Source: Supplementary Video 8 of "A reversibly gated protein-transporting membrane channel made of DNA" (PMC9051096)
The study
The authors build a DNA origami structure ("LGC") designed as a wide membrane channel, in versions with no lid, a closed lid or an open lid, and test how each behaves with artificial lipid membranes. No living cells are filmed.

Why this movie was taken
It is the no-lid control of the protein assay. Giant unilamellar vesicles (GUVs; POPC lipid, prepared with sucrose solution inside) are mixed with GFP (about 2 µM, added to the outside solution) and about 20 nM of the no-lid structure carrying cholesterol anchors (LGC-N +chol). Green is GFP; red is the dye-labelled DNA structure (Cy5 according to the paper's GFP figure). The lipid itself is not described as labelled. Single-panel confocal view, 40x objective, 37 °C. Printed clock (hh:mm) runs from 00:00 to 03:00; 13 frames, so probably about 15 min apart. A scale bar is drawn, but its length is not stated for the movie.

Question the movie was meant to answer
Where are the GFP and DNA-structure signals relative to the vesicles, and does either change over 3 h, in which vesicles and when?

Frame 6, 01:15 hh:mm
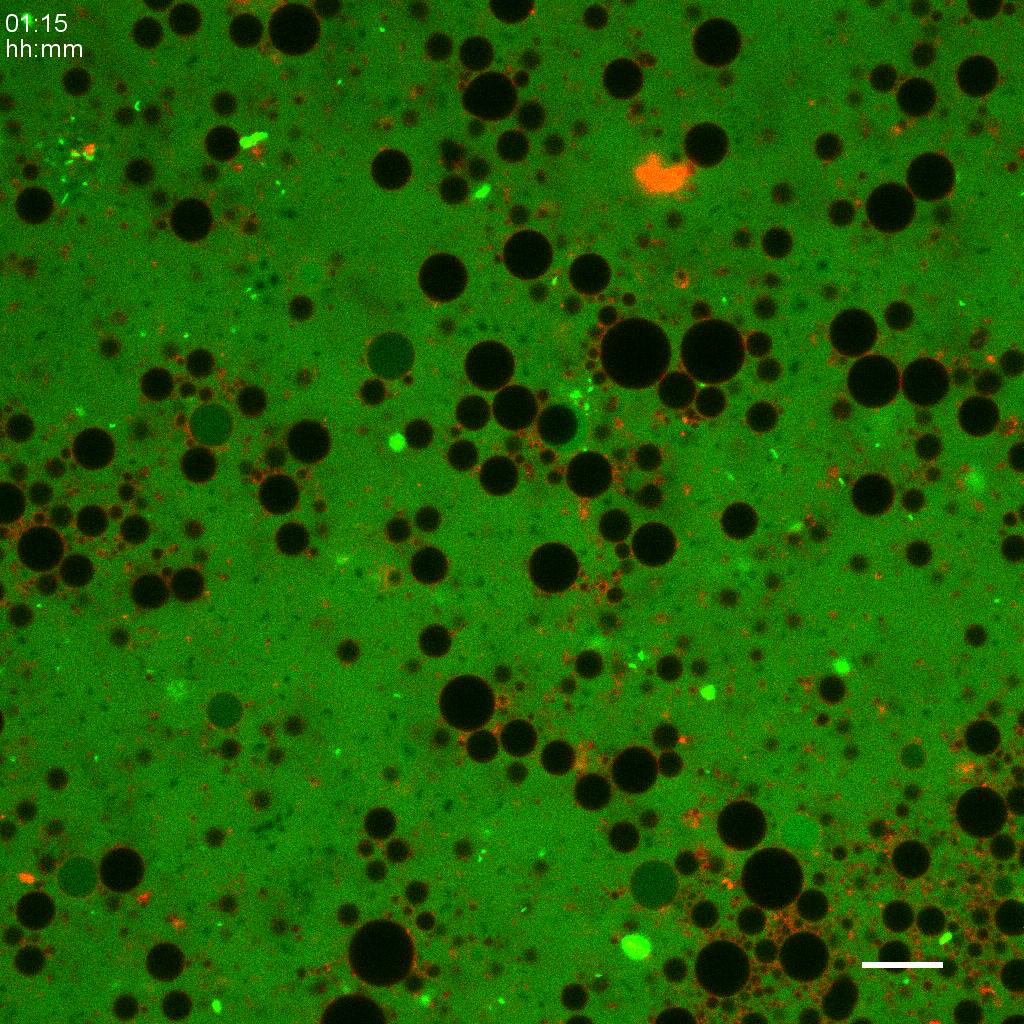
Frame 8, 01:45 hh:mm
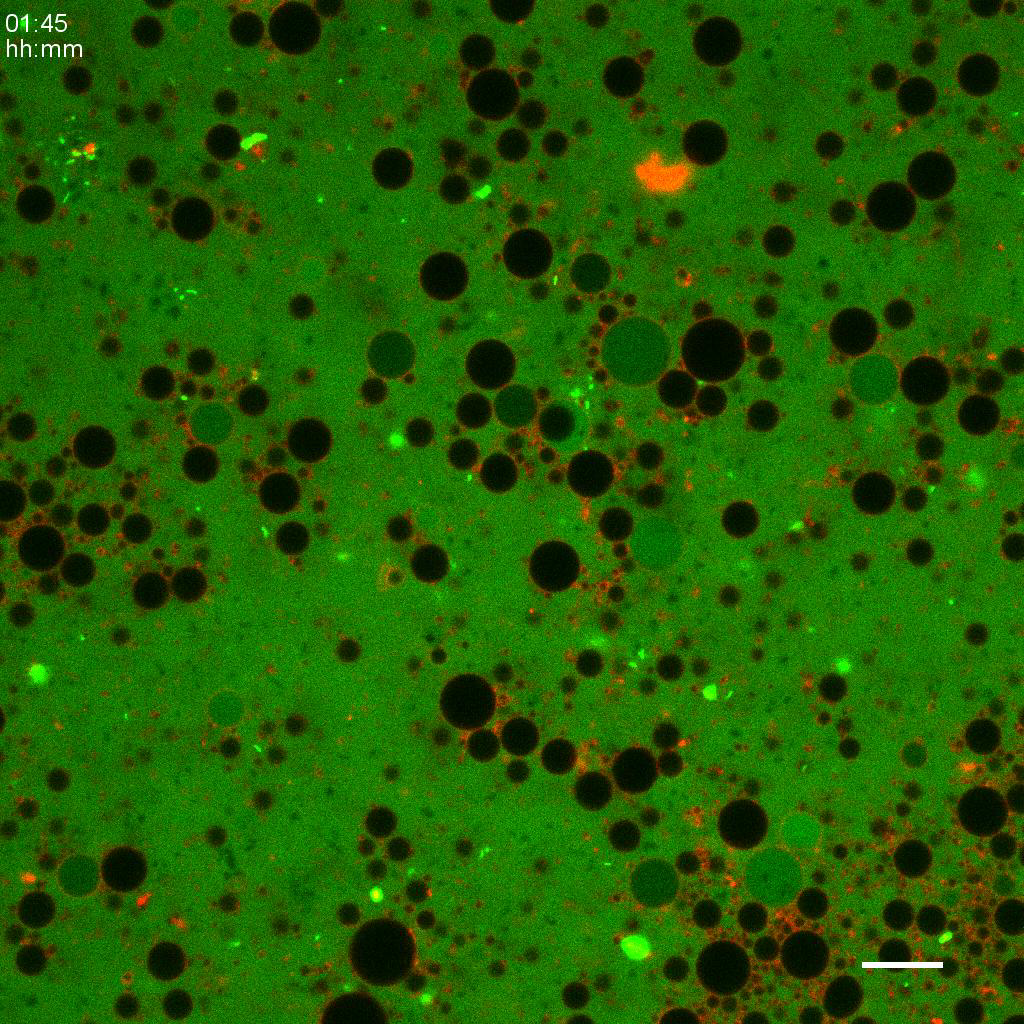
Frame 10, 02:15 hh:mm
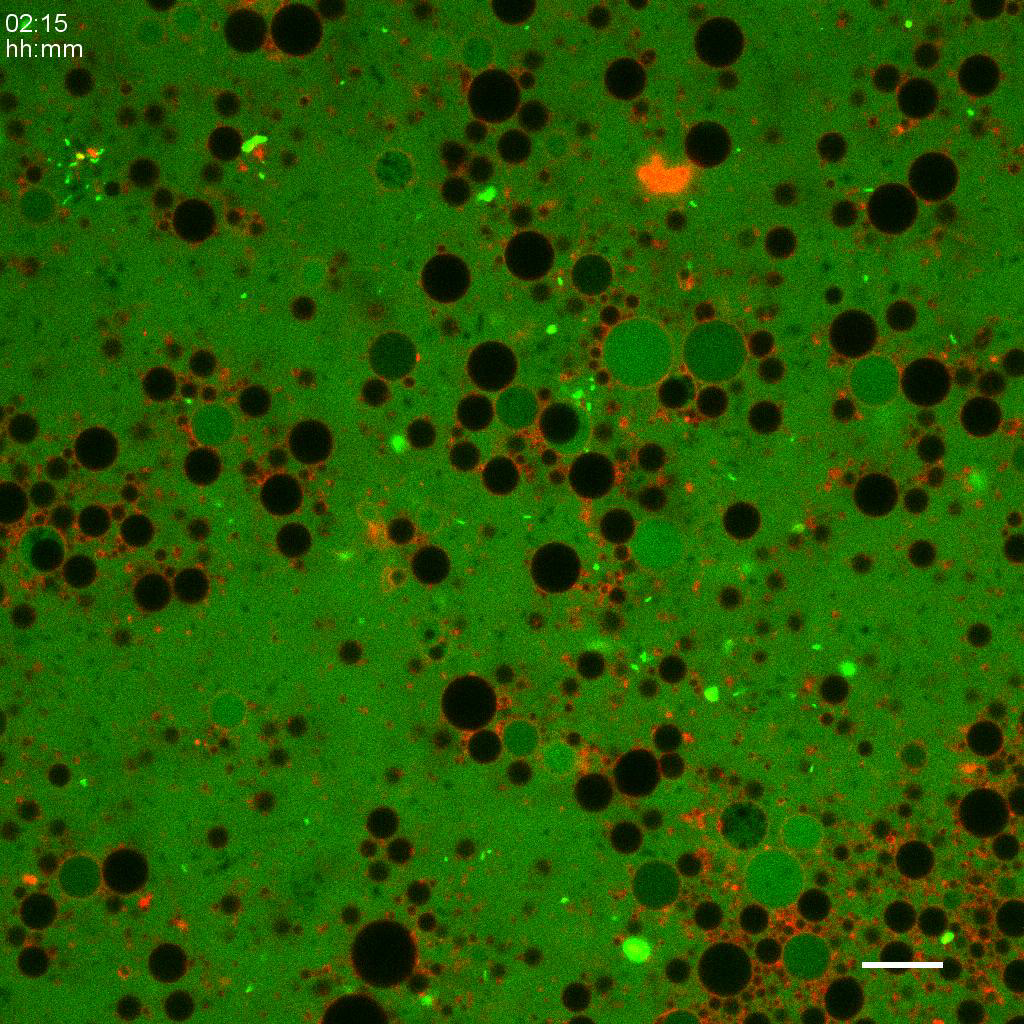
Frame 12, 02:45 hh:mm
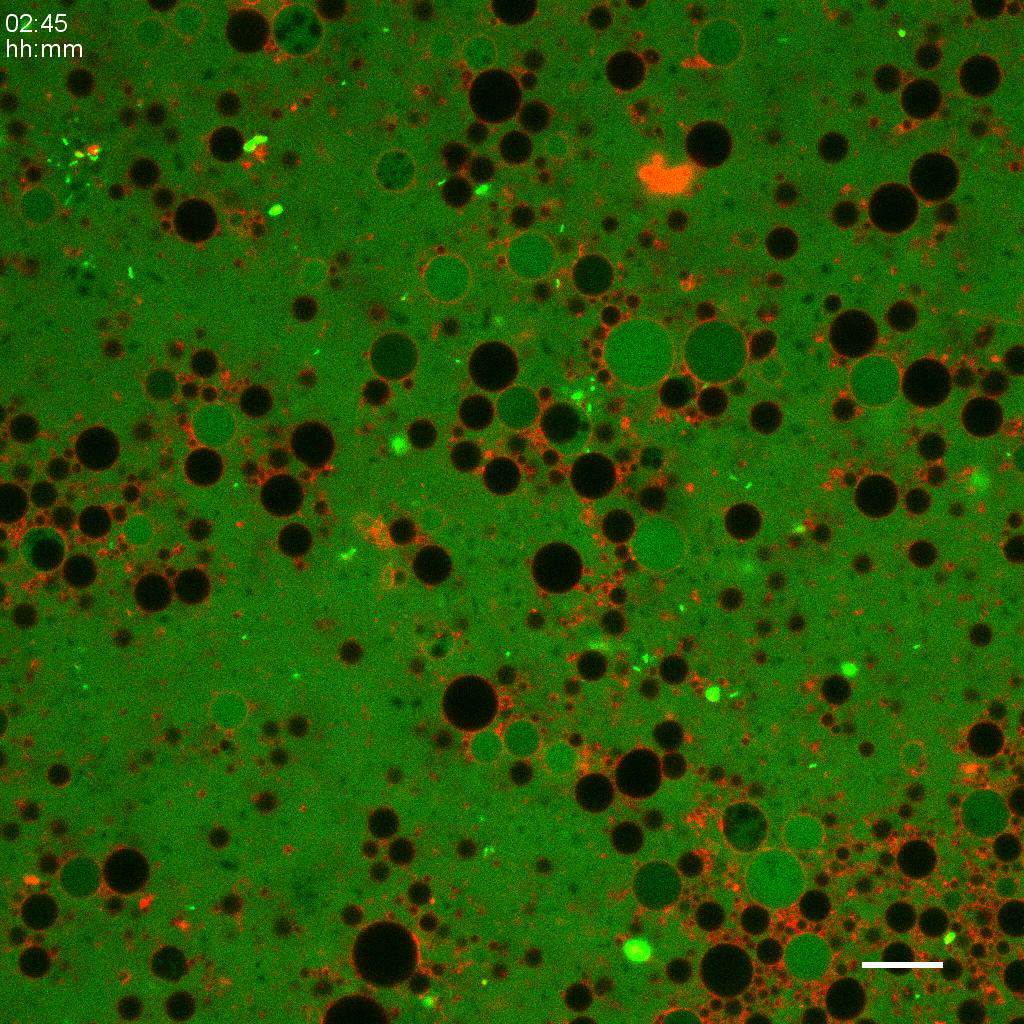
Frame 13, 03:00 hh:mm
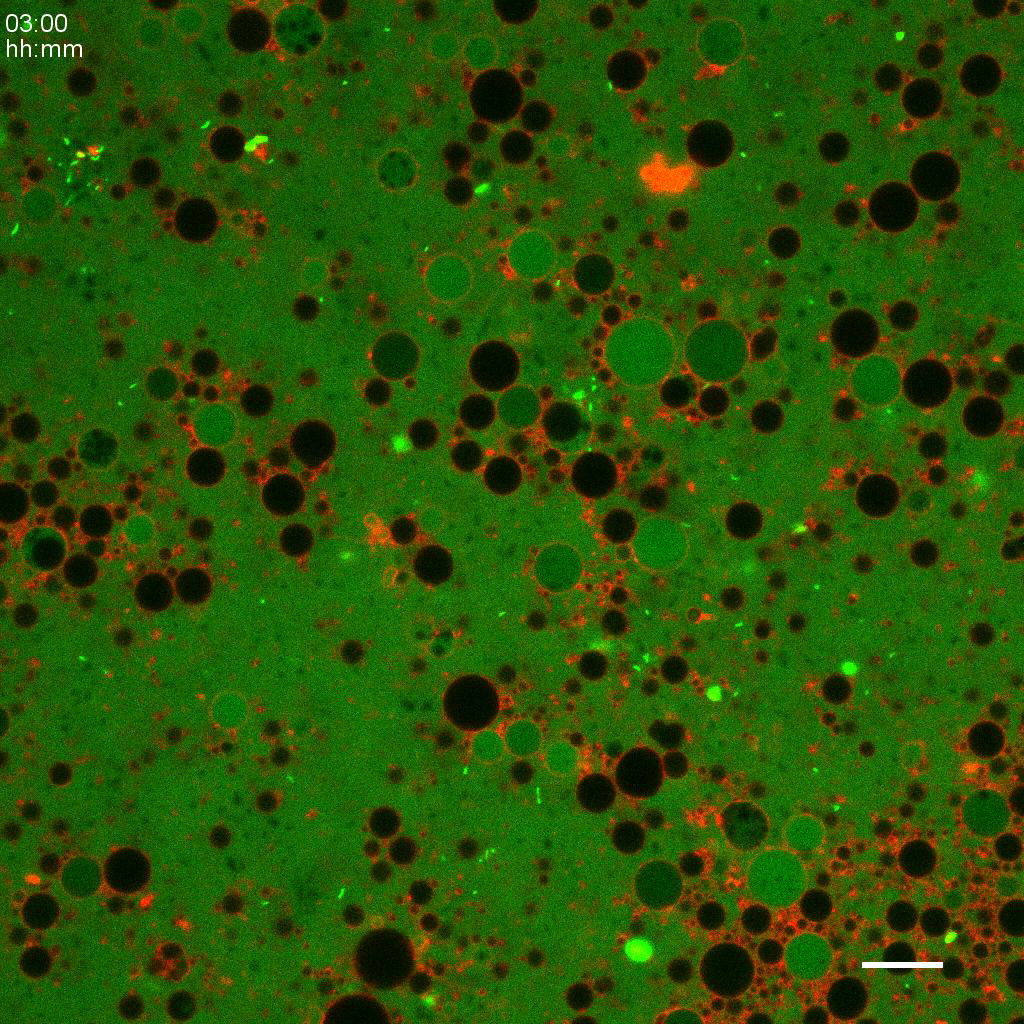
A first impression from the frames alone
Some lumens stop filling well below the bath level and hold there. Frames and earlier measurements: one lumen stays near 40% of the bath from 01:15 to 03:00, and the partner of the big pair stalls near three-quarters after 02:15, while others climb steadily to the bath level. Established: one permanently open, wide, non-selective pore should let GFP equilibrate fully. Inference: paths close, clog with GFP or structure clumps, or were transient defects that resealed. An open-until-equilibrium channel cannot explain this alone.

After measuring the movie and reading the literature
Some vesicles stop filling partway and stay there
In one film of a wide DNA channel, 5 of 17 artificial vesicles that could be followed let a fluorescent protein in to between a quarter and two-thirds of the full level and then held there for 45 to 105 minutes, so the way in seems to have shut; what shut it was not tested.

The direct tests of closure, bleaching a stopped vesicle or adding a second dye late, cannot be run on this film, and the one comparable film speaks against a general claim: with the opened-lid channel, none of 15 newly opened vesicles stopped below 0.8 of full.

The DNA channel is meant to be a wide hole, so GFP should flow in until inside and outside match. In the no-lid movie, 17 single-compartment vesicles opened early enough to follow. Seven filled. Five jumped within 15 minutes to between a quarter and two-thirds of full and stayed flat. Five were intermediate: one filled in two steps, two sat flat and then crept up, two ended above 0.8. Another 52 never filled.

Both vesicles named by the first reader are real cases. The one left of centre goes from 0.02 to 0.40 of the bath at 01:15 and reads 0.39 at 03:00. The right partner jumps to 0.74 at 02:15 and holds 0.72, for four frames only. A constant fits the five plateaus about eight to thirty-three times better than a permanent hole, though flatness was part of how they were chosen. Their permeability fell at least about 20-fold.

Focus, light and bleaching are unlikely: same-size vesicles stay dark in the same frames, and stopped lumens are smooth while nested ones are patchy.

Elsewhere, vesicles part-filled from the start can hold: one near 0.57 and two that rise late with the opened-lid channel, one near 0.40 for three hours with the closed lid. This shows that part-filled vesicles can stay sealed. It also shows that part filling can arise before filming, even with a closed channel, which suits rupture and resealing.

What is seen is a route that opens and then shuts. What shuts is untested. The closed-lid channel coated membranes without obvious new filling, though five of its 92 vesicles ended above 0.2 and were not checked singly. That leans towards the channel; the 0 of 15 leans away. A brief lipid gap or a small rupture remains open, and a slight shrinkage is not excluded.

The paper scores influx yes or no at 0.5 and plots three GFP traces, one levelling near 0.82 without comment in the passages read. The nearest DNA-pore paper opened reports roughly exponential filling, another omits slow fillings as leaks, and leakage that stops early is known for peptides. What is left as new is narrow: stopped filling in 5 of 17 vesicles, and one stop-restart, in one film of one DNA channel.

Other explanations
1) Permanent pore slowly approaching the bath: rejected for the 5 plateaus; fits 4 of 7 full vesicles. 2) Unresolved nested vesicles (about 7%): visible nesting gives patchy lumens, plateau lumens are smooth, and the two-step vesicle does not fit; very small packed ones not excluded. 3) Focus, illumination, bleaching (about 3%): dark vesicles stay dark in the same frames, onsets are abrupt. 4) Osmotic or shear rupture and resealing unrelated to the channel (about 15-20%): part-filled vesicles exist at t=0 in LGC-O and LGC-C+chol, which supports it; rim radius fell 25.5 to 24, 27 to 26 and 23.5 to 22 px at the opening frame of three plateaued vesicles, and the first two came back by 0.5-1.5 px, so within the method's scatter, but a mild shrinkage is not excluded. Against: no filling in LGC-C -chol. 5) Fusion with a neighbour: no size step found. 6) Lumen bleaching balanced by slow refill: needs tuning in 5 vesicles.

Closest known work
Nearest in system: PMC5036142 (opened, by passage): DNA origami T pore in giant vesicles, lag then roughly exponential dye influx, rate rising with vesicle area; mentions spontaneous closure in an earlier planar-bilayer set-up. What is left: flat, part-filled vesicles and one stop-restart. PMC6906287 (opened, by passage): 9 nm DNA nanopore, true/false filling, slow multiframe fillings omitted as leaks; no treatment of stopped filling seen. Nearest in behaviour: PMC12415194 (opened, by passage): peptide leakage that bursts and stops before vesicles empty; peptides, small vesicles, outward flow. Abstracts only: PMC8323123 (transient light-made pores load giant vesicles), PMC5906680 (two-step insertion of DNA pores).

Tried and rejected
Rim dye as predictor: final rim red +5.7 in plateaued (n=5) and +10.4 in full (n=7) relative to unfilled, ranges overlap; no claim. Radius: scatter about 1.5-2 px in most vesicles and the finder failed on one unfilled vesicle, so shrinkage is not settled. Nested vesicles excluded; y426,x564, whose level falls from 0.55 to about 0.2, contains a dark inner vesicle. Ratios above 1 are probably from bath rings dimmed by out-of-focus vesicles, hence normalisation to full lumens. LGC-C+chol: 87 of 92 vesicles (r>=13 px) end below 0.2, four at 0.2-0.4 and one above 1; these five were not inspected one by one, and the per-vesicle printout for that movie was cut off. LGC-O printout was also cut short after the classes used here. Dynamically closed movie rejected for focus. First all-movie run returned nothing and was redone.

